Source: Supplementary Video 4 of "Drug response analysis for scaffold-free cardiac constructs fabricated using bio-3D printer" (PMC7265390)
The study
The authors print spheroids of human cells (50% iPSC-derived cardiomyocytes, 25% umbilical vein endothelial cells, 25% dermal fibroblasts) onto a needle array, where they form a tubular construct. They track the needle tips as an indicator of contractile force and test whether this can be used to assess drug responses.

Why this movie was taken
It is one of a set of drug tests. Propranolol, a β-receptor blocker, was added at 5 µM for 30 min, then replaced with drug-free medium. A construct on its needles, cultured for 7 days after printing, is filmed through a stereomicroscope with a colour camera (30 frames per s). No fluorescent marker is described; the colours are not explained. The movie is a single panel with successive clips; printed captions give the stage, from "Before addition of the propranolol" to "60 min after removal of the propranolol". There is no running clock or scale bar, and playback speed is not stated.

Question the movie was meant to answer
Do the beating rate and needle movement of the construct differ before, during and after propranolol treatment, and if so, how?

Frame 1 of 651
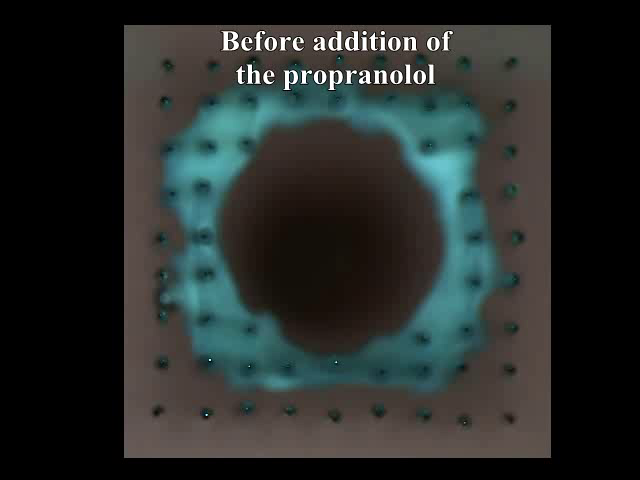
The construct is a ring of human heart-like tissue, seen end-on, whose printed spheroids have fused over 7 days into one continuous wall around an open lumen. No spheroid boundaries remain, though the lobed margins probably retain some of their outline. Cardiomyocytes make up half the input cells and supply the force; endothelial cells and fibroblasts probably contribute cohesion and matrix, but the cell types cannot be told apart here.

iPSC-derived cardiomyocytes typically fire spontaneously, through pacemaker currents and calcium cycling, and gap junctions spread each action potential so that neighbours contract together. Needles embedded in the wall should then bend like small springs, so tip movement reports force and its rhythm reports rate. Most needles outside the ring look free of tissue and could serve as a reference, although the wall reaches a few along its sides.

Propranolol will test how far β-receptor signalling through cAMP and PKA supports this beating. With no agonist described, any slowing or weakening would point to basal receptor tone, or to the direct sodium-channel block known for propranolol at micromolar doses. Washout tests reversibility.

The tissue is now untreated and intact, gripping its needles. One frame cannot show whether it is relaxed or contracting, so the baseline beat must come from the frames ahead.

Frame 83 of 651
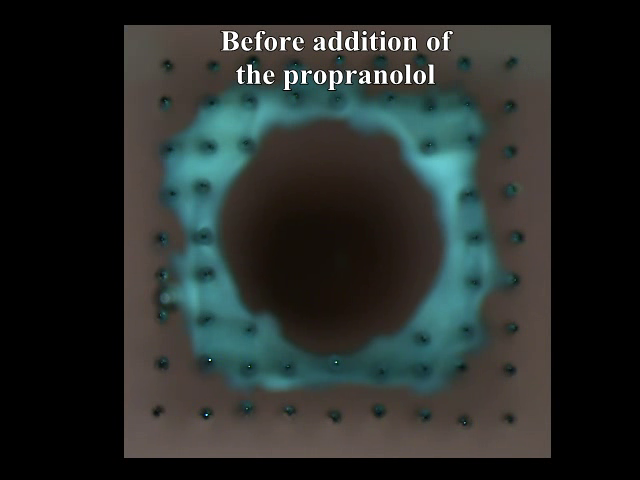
The untreated construct beats spontaneously and regularly. It opens part-way through one contraction, contracts again twice, and has just begun the next upstroke as the interval ends. Each time the lumen margin moves inward and recoils, and embedded needles are drawn toward the lumen while needles free of tissue outside the ring stay put, so this is tissue force and not camera movement. Beats come about every 0.92 s, near 65 per minute; playback is in real time, since a companion movie of a paced construct twitches at its labelled 1 Hz.

Each twitch rises within about 0.1 s and is over in about 0.4 s, and separate parts of the ring move within about 0.1 s of each other. That fits action potentials spreading quickly through gap-junction-coupled cardiomyocytes rather than spheroids beating on their own. The movement is tiny, with needles shifting at most 1 to 2% of their spacing and the lumen losing under 1% of its area. The needles are stiff, so the cells probably spend most of their effort building tension rather than shortening.

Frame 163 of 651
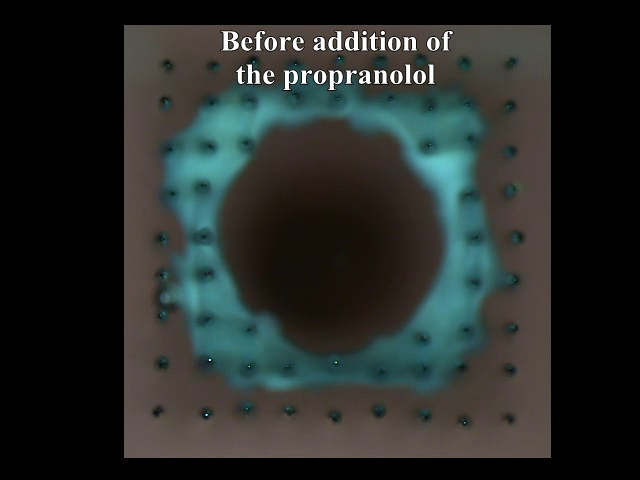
The untreated construct keeps its pacemaker rhythm, contracting three more times (peaks near frames 87, 114 and 141) and resting in diastole at the end. The spacing stays at about 0.9 s, so the baseline is close to 65 beats per minute, and twitch size holds steady or grows slightly. The margin returns to the same place after every beat, with no contracture building up between them.

Force is shared unevenly around the ring. The needles midway along two opposite walls are pulled inward furthest, about 1 to 1.5% of the needle spacing, and those in the side walls move less than half as far. One needle at an inner corner is pulled slightly outward, into the thicker corner tissue, so tension there probably runs along the wall as well as toward the lumen. The strand reaching an outer needle tugs it inward with each beat, which shows that it transmits the wall's force. This gives a clear baseline of rate and needle excursion for judging propranolol.

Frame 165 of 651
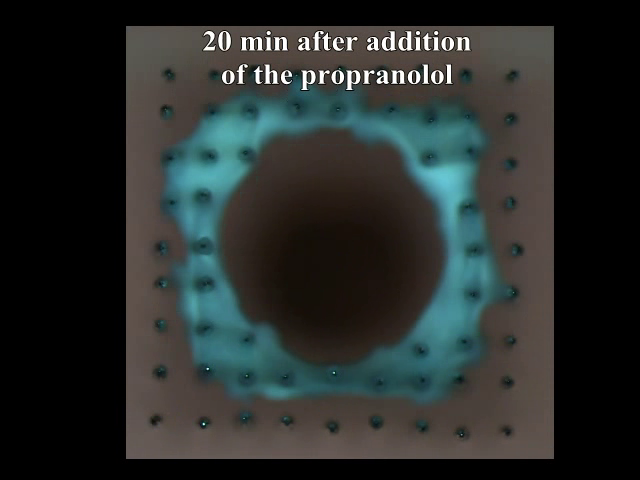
The construct has now had 20 min in propranolol, and its resting form is unchanged. The movie has jumped to a new clip: ring and outer needles are displaced and slightly rotated together, so this is repositioning between recordings, not tissue movement. Relative to those outer needles, the embedded needles keep their spacing, and the lumen keeps its width and lobed margin. The tissue has neither tightened into a contracture nor slackened or pulled off its needles.

At 5 µM, far above propranolol's known nanomolar affinity for β-receptors, the accessible receptors are probably blocked, although drug penetration into the deeper wall is not shown. Lower cAMP and PKA activity would be expected to alter pacemaking, calcium entry and twitch size more than resting shape, which probably depends largely on matrix and fibroblast tension. An unchanged outline therefore says nothing yet about β-blockade of beating; rate and needle excursion must come from within this clip.

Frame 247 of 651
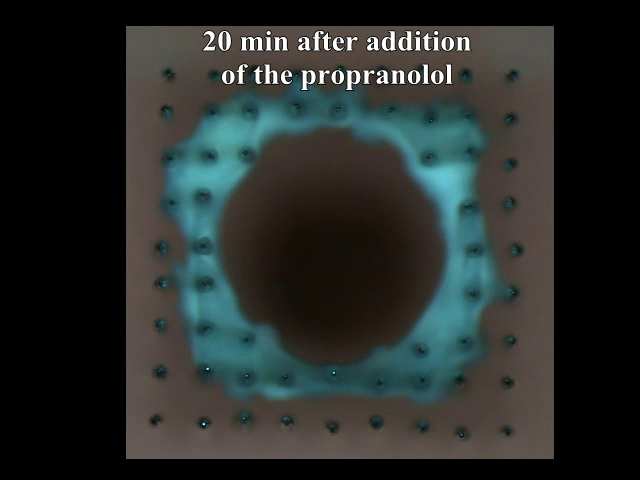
Twenty minutes into propranolol, the construct has stopped making visible contractions. Over this interval of about 2.7 s the untreated rhythm would have given two or three beats, yet the lumen margin shows no twitch and neither the embedded needles nor the strand's outer needle are pulled inward. The margin's only apparent change is a slow wander that follows the brightness of the whole picture, so it is lighting and not tone.

The tissue rests in a relaxed state rather than locked in contracture, since the lumen is no narrower. This is more than the mild slowing usually expected from losing basal β-receptor tone, because pacemaker currents and calcium cycling normally continue at basal cAMP. In other human iPSC-derived tissue without added agonist, 300 nM propranolol slowed beating with no clear effect on force, and sodium-channel block was offered as a cause (PMC9110810). At 5 µM such a direct effect could add to β-blockade here, but the movie does not show which one acts, nor whether the cells have stopped firing or only stopped pulling measurably.

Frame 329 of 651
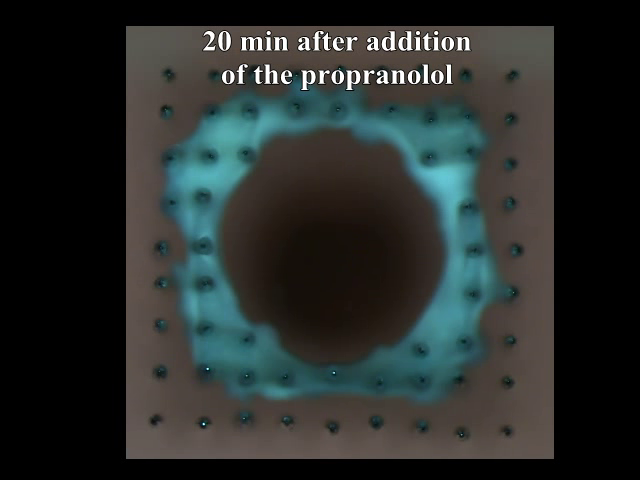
The construct stays mechanically silent in propranolol, now for about 5.5 s in this clip, where the untreated rhythm would have given about six beats. No part of the lumen margin twitches, and the embedded needles move no more than the outer ones.

The rate has therefore fallen to fewer than about ten visible beats per minute, or any remaining twitch is less than roughly a fifth of its untreated size. The whole ring has fallen quiet together, with no surviving local patch of beating, which fits a failure of pacemaking or conduction throughout the coupled tissue. A loss of contraction with firing still running underneath cannot be excluded, and calcium or voltage imaging would be needed to tell. Passive tension, probably carried by matrix and fibroblasts, still holds the wall on its needles, so the loss is of active force and not of structure.

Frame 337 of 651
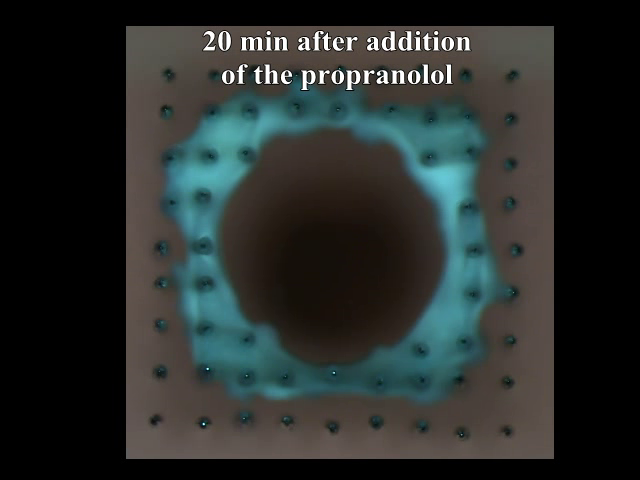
The construct does not contract in this last quarter second in propranolol, which is too short to say much alone. It brings the beat-free stretch to about 5.8 s, more than six times the untreated gap between beats, so an ordinary diastolic pause does not explain it. The cardiomyocytes are either silent, firing very rarely, or pulling too weakly to move the needles, and the wall remains relaxed and anchored.

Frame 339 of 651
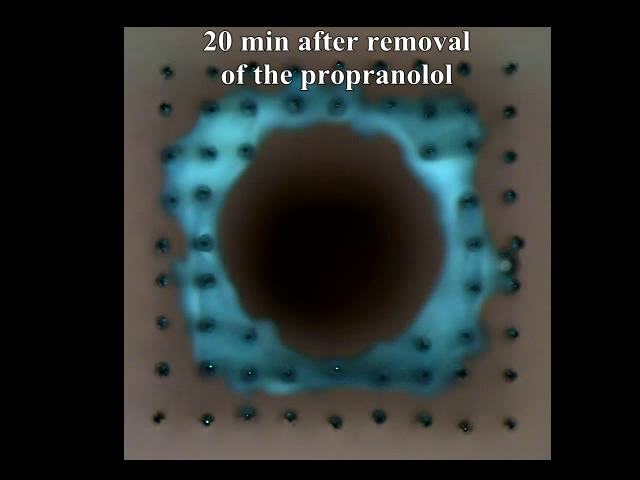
The construct has now spent 20 min in drug-free medium, and its resting form has come through exposure and washout unchanged. About 30 min of experiment separate the two clips, so the small joint shift of ring and outer needles is repositioning. Against those outer needles, the embedded ones keep their spacing and the lumen keeps its lobed margin and width to within blur. The strand still reaches its outer needle, though a round body with a dark rim, probably a bubble, has newly lodged beside it and hides part of its outline. The matrix and fibroblasts that probably carry resting tension have neither tightened nor given way.

Removal from the medium need not mean recovery at the receptor. Propranolol is lipophilic and can linger in membranes, and even 1% of the dose, 50 nM, would exceed its nanomolar affinity for β-receptors. Any direct sodium-channel block, needing micromolar drug, should fade sooner. Whether the silent tissue resumes beating must be judged from within this clip; this first view shows it relaxed.

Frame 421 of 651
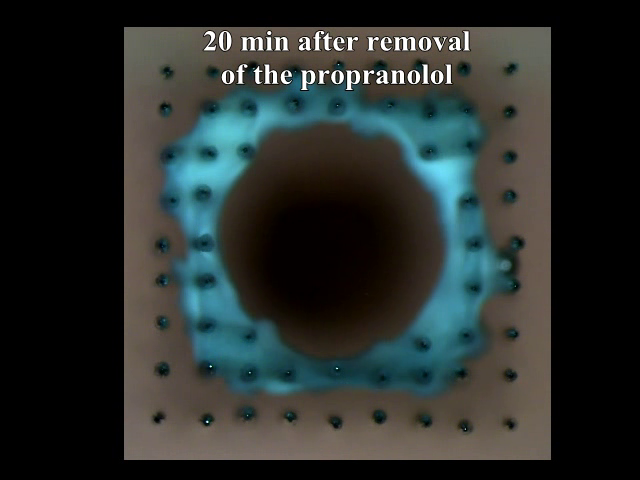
The construct is beating again 20 min after propranolol was removed, with three contractions peaking near frames 355, 385 and 415, the last nearly relaxed as the interval ends. The lumen margin moves inward and recoils as it did before the drug, embedded needles are pulled toward the lumen, and the free outer needles stay still. The strand again tugs its outer needle inward, so the force path through it is intact.

The loss of beating was therefore reversible, and the pacemaking, coupling and contractile machinery survived. Beats are about 1.0 s apart and very even, near 60 per minute, slightly slower than the untreated 65. This recovery fits a direct, micromolar action that fades as the drug is diluted, while drug lingering on β-receptors could account for the slight slowing, but both readings are guesses. A difference of a few beats per minute in one construct could also come from temperature or handling.

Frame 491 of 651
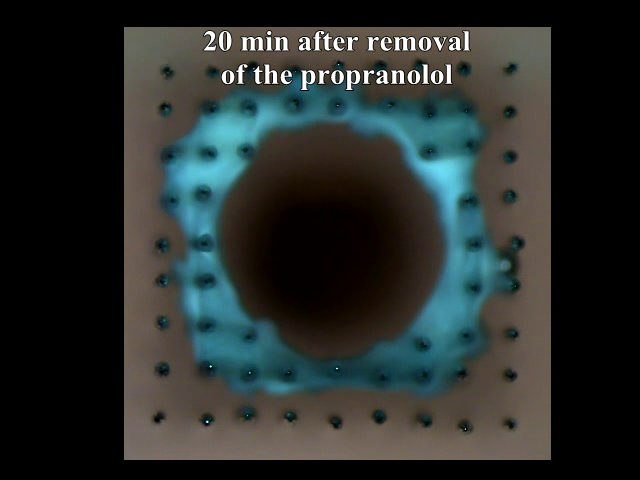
The construct continues its recovered rhythm, contracting twice more (peaks near frames 445 and 475) and resting in diastole at the end. The interval stays at 1.0 s, so the rate is a steady 60 per minute with no pauses or extra beats, and the whole ring still contracts together.

Force has largely come back as well. Averaged over the needles that moved at baseline, the excursion is about 90% of its untreated size, although the lumen margin moves somewhat less than before. Focus and lighting differ between clips, so this small shortfall in margin movement need not be a real loss of force. The wall relaxes fully between beats, with no rebound contracture and no overshoot in force after the drug.

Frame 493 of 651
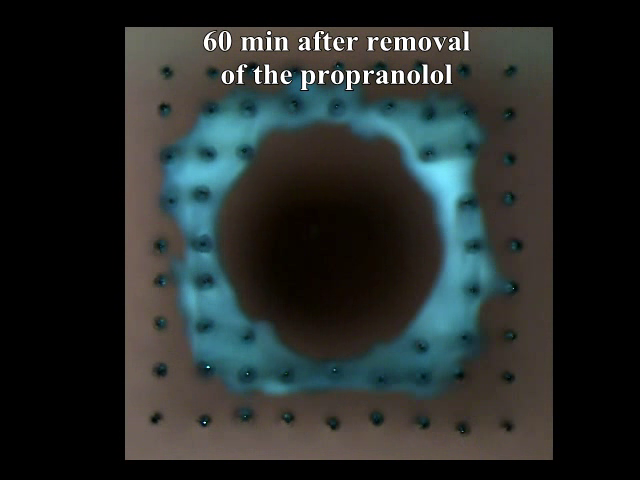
The construct has now had 60 min in drug-free medium, and its wall is still anchored in the same form. About 40 min of experiment separate these clips, so the slight joint shift of ring and needles is not a beat. The embedded needles keep their spacing from the outer ones and the lumen keeps its width, so the tissue shows no delayed contracture, slackening or detachment; this view catches it relaxed.

The one local difference lies beside the strand reaching an outer needle. The round body, probably a bubble, has gone, exposing the strand's whole taper.

The longer washout gives propranolol held in membranes more time to leave, so β-receptor signalling has probably recovered further. If lingering blockade was slowing the recovered beat, the rate should now rise toward its untreated value; this first view cannot show it.

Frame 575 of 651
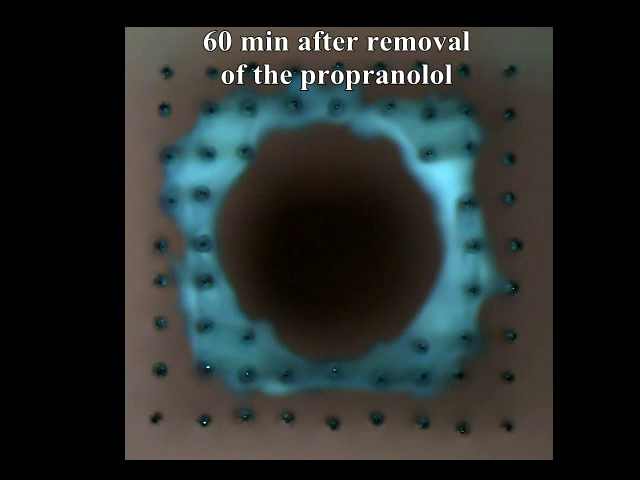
An hour into washout, the construct beats at its untreated pace, contracting three times (peaks near frames 499, 527 and 553) and resting in diastole as the interval ends. Beats are about 0.92 s apart, near 65 per minute, compared with 60 at 20 min of washout. That return fits the last of the drug leaving the tissue, and with it any residual β-blockade, though one construct cannot separate this from small changes in temperature.

The lumen margin narrows and recoils with each beat and the needles midway along the opposite walls are pulled inward about as far as at 20 min of washout. The strand, now unobscured, still pulls its outer needle inward in step with the ring. The two embedded needles in the thin side wall beside it move less than half as far as before, so force may have been redistributed locally, or the tips are harder to follow in this clip. Twitch shape is unchanged, lasting about a quarter of a second at half height, so contraction and relaxation show no lasting slowing.

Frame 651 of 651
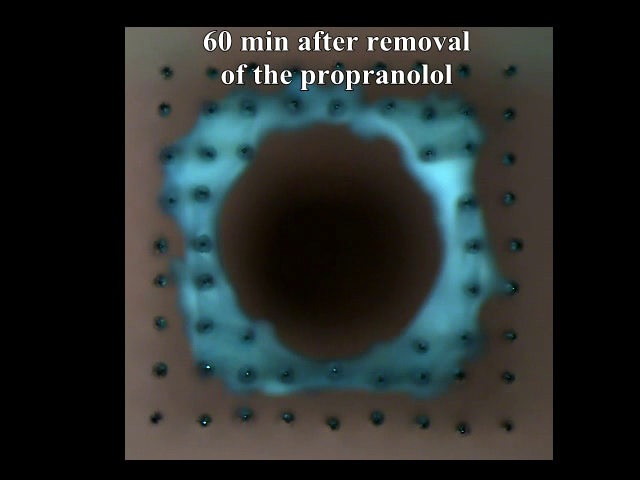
The construct ends the movie beating steadily, with three more contractions (peaks near frames 581, 609 and 637) at the same 0.92 s spacing and a relaxed wall at the close. Its cardiomyocytes have regained the untreated rate of about 65 per minute, and the needles that moved at baseline average about 80% of their first excursion, with scatter from needle to needle too large to call this a lasting loss of force.

Propranolol therefore abolished visible beating and the effect reversed on washout. The wall stayed on its needles throughout, so the drug switched active force off and on without gross mechanical damage. Reversal also argues against cell death as the cause of the silence. What it does not settle is the mechanism, because loss of basal β-receptor drive and direct block of sodium or other channels would both stop the needles and both recover.

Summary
The construct is a ring of fused spheroids gripping a needle array. Its cardiomyocytes fire spontaneously and contract together, and each beat draws the lumen margin and the embedded needles inward while needles free of tissue outside the ring stay still. The movements are tiny, at most 1 to 2% of the needle spacing and under 1% of the lumen area, so the cells probably build tension more than they shorten. Playback is in real time, because a companion movie of a construct paced at 1 Hz and 2 Hz shows those rates at 30 frames per s.

Four clips of about 5 to 6 s follow the tissue. Untreated (frames 1–163), it beats regularly. Twenty minutes into propranolol (165–337), it makes no visible contraction for 5.8 s. Twenty minutes after removal (339–491) it is beating again, and at 60 min (493–651) it does so at its original pace. The wall stays anchored throughout, without visible contracture or slackening. Shifts between clips move ring and outer needles together and reflect repositioning.

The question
Yes, both rate and needle movement differ, reversibly. The rate is about 65 per minute before the drug, with no beats seen during it, about 60 at 20 min of washout and about 65 at 60 min. Needle excursion falls to nothing measurable in propranolol, then returns to roughly 90% and 80% of baseline on average, with scatter between needles. Twitch duration is the same in all three beating clips, about a quarter of a second at half height.

The silent clip allows very rare beats, fewer than about ten per minute, or twitches below about a fifth of normal size. Handling alone is an unlikely cause, since constructs in the companion isoproterenol and blebbistatin movies keep beating after drug addition, but no vehicle control is shown here and this is one construct. The mechanism is not shown. Loss of basal β-receptor drive is one candidate; the companion isoproterenol construct, which speeds from about 28 to about 67 beats per minute, suggests that the study's constructs respond through these receptors. Direct sodium-channel block is another. Without agonist, 300 nM propranolol slowed other human iPSC-derived constructs with no clear effect on force (PMC9110810), but 5 µM did not significantly affect action potential duration or late sodium current in control iPSC-derived cardiomyocytes (PMC7438478).

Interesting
Propranolol silences the ring more completely than blebbistatin, a direct myosin inhibitor, does in the companion movie, where weak regular twitches remain. That suggests a failure of excitation rather than of the motor, which is a guess from two constructs at single doses. Voltage or calcium imaging in propranolol, with electrical pacing, would test it: if pacing restores twitches, pacemaking failed; if not, excitability or coupling to contraction did. A β-blocker with little sodium-channel action would separate the two targets.

A tapered strand reaches an outer needle and pulls it inward with each beat, so it is mechanically coupled to the wall. I am confident of the pull, not of whether the strand itself contains contracting cardiomyocytes or is passive fibroblast-rich tissue. Staining for troponin, vimentin and collagen, or cutting its base while it beats, would distinguish these.

Needles do not report equal force. Those midway along two opposite walls move furthest, side-wall needles less, and one inner corner needle moves outward into the thicker corner tissue. The wall's uneven thickness probably directs tension along it, though needle stiffness could differ. Reading several needles with calibrated stiffness would show how far a single tip can stand for the whole construct.

